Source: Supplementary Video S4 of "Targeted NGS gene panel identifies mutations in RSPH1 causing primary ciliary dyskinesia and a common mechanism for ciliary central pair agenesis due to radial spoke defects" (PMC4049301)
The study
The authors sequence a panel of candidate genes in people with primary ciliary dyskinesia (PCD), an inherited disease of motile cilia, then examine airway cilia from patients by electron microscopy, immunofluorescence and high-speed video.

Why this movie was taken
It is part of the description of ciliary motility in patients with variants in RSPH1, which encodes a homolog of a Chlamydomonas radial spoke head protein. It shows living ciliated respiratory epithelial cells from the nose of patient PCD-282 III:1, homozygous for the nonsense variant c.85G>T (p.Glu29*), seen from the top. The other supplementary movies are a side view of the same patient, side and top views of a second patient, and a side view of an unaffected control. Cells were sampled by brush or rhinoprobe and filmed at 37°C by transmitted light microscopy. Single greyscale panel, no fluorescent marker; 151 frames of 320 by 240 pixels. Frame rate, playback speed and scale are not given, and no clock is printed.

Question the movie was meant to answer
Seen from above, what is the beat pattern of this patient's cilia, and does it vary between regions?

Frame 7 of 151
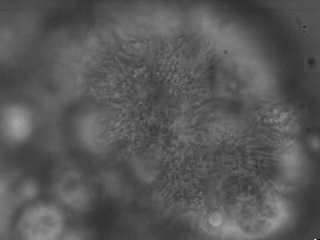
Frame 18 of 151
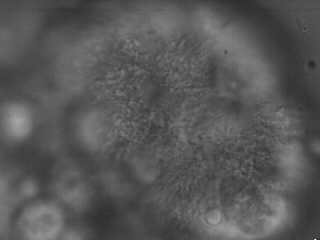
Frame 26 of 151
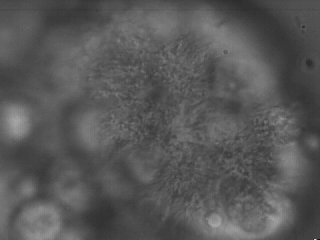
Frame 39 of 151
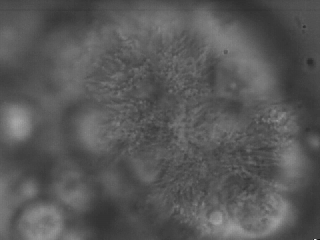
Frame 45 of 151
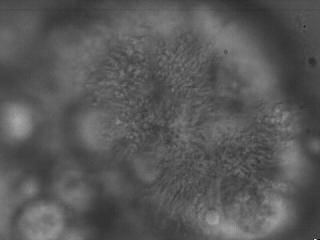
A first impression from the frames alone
Two beat paths side by side at a similar rhythm: open clockwise loops next to a mainly back-and-forth swing. Seen: bright points at the right edge, probably tips, slide outward, return nearer the lower margin and end close to their start (about frames 5-36, again about 51-80). The adjoining tuft lies down as parallel strands toward the same side on every beat (about 7, 39, 72, 104, 136), with almost constant heading. Both repeat about every 30-32 frames, so rhythm seems shared while path is not. Established: rotating beats are reported with spoke-head defects. Inference: loss of RSPH1 may leave bending near the boundary between planar and rotating modes, with load, cilium length or residual spoke function in each cell choosing the mode. Alternatively, both groups make the same curved stroke seen at different angles on a domed clump.

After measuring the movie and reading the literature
Looping and back-and-forth cilia beat side by side
In one clump of nose cells from one patient lacking the spoke protein RSPH1, one patch of cilia traces open clockwise loops for about three beats while the patch beside it swings almost straight back and forth at a similar rhythm, but the difference fades later and viewing angle could explain it.

The tests that would decide the meaning cannot be run here: there is no tilt-corrected path, no control top view, and no staining of these cells.

Airway cilia normally sweep forward and back. Radial spokes help to keep that sweep flat, and this patient lacks a spoke-head protein, RSPH1. The first reader saw two beat paths side by side in one clump.

The observation holds for one edge patch and one adjoining tuft, over about three beats in one movie. At the right edge, 384 of 384 overlapping flow tracks turn clockwise, almost as full ellipses. In the tuft, measured the same way, tracks enclose nearly nothing: median +1 against -21 square pixels. The tuft lies down as strands toward the right and stands up as dots between. Periods are similar, about 31 and 32-34 frames, not proved equal. Synthetic motion shows that the method returns zero for straight motion and recovers ellipses, and the body below the edge moves less than 2 pixels in the first 50 frames.

Several measurements weaken the contrast. A cruder direct tracker found 76% of 125 edge tracks clockwise against 49% of 101 in the tuft. The tuft has a slight counterclockwise component. After about frame 89 the two axis ratios are alike, 0.35 and 0.38, and in the last third the nearby body moves more, up to 4 pixels. Elsewhere, a lower-left patch loops clockwise every 24.8 frames, and the blurred upper-left rim loops counterclockwise. The second patient's top view is mostly near-linear, 75% of 108 grid points, with few weak loops.

I put a real difference in stroke at about 50%. The edge's short axis is about three times larger, and the tuft is seen end-on during its cycle, so it is not simply viewed from the side. The main rival, about 38%, is one stroke seen at different angles on a dome: clear loops sit at rims and have both handednesses. That load, length or residual spoke function chooses the mode is untested, as is RSPH1 loss as the cause of this particular contrast.

The paper already states that regions of this movie beat in circles instead of in a plane. Mouse Rsph4a loss gives rotating and mixed beats. What is left is a measurement of two adjoining patches, and a single late flattening that a change of tilt could produce. A focal stack with tip tracking, and control top views, would decide it.

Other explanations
1) The same stroke seen at different tilts on a domed clump: about 38%. For: clear loops are at rims, interior patches are near-linear, both handednesses occur; effective and recovery strokes of isolated tracheal cilia run at different heights (abstract only), so an oblique view could open the path; the loop flattens while the nearby body moves more. Against: in my unmodelled reasoning, a dome with one stroke direction fits the upper-left and lower-left loops but not the right edge. 2) Drift, rocking, compression or tracking bias: about 6% for the early loop. Against: synthetic control, dust and small early body motion. For: the direct tracker was weaker; a cell at 262,205 next to the tuft rocks up to 7 px and could add to tuft flow. 3) Contact or fluid drag changing the edge path: about 6% as sole cause, untested. Single tips are not resolved well enough to exclude swapping between neighbours.

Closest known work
Nearest: PMC4049301 (the source, passages opened): same movie, regions of circular beating reported; left over is only the measured paths of two adjoining patches and their change in time. PMC7147805 (passages opened): Rsph4a-null mice with clockwise tracheal rotation, ependymal rotation mixed with planar beating, oviduct 27% counterclockwise rotation and 73% small-amplitude beating of 52 cells; same kind of mixture, but another gene and species. PMC11011699 (passages opened): RSPH4A patients, rotational top view in 100% of samples against bidirectional controls. PMC6197291 (abstract only): stroke heights differ in isolated tracheal cilia; supports the projection rival. PMC3308995 and PMC9981940 (keyword reads): no matching tip-path result in what was returned.

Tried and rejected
My earlier draft said the loop closed while the body below hardly moved; the last-third range of 4.0 px contradicts this and the argument is withdrawn. The late flattening is therefore no longer used against a fixed cell property. Phase-correlation body tracking jumped and was replaced by template correlation. Whole-pixel tip tracking gave artificially horizontal paths. Velocity asymmetry did not reveal the effective-stroke direction (skew -0.21 in both patches). Ellipticity of the 'upper' and 'mid' patches was unstable between windows and not used. Movie 2 is too coarse for a firm negative.

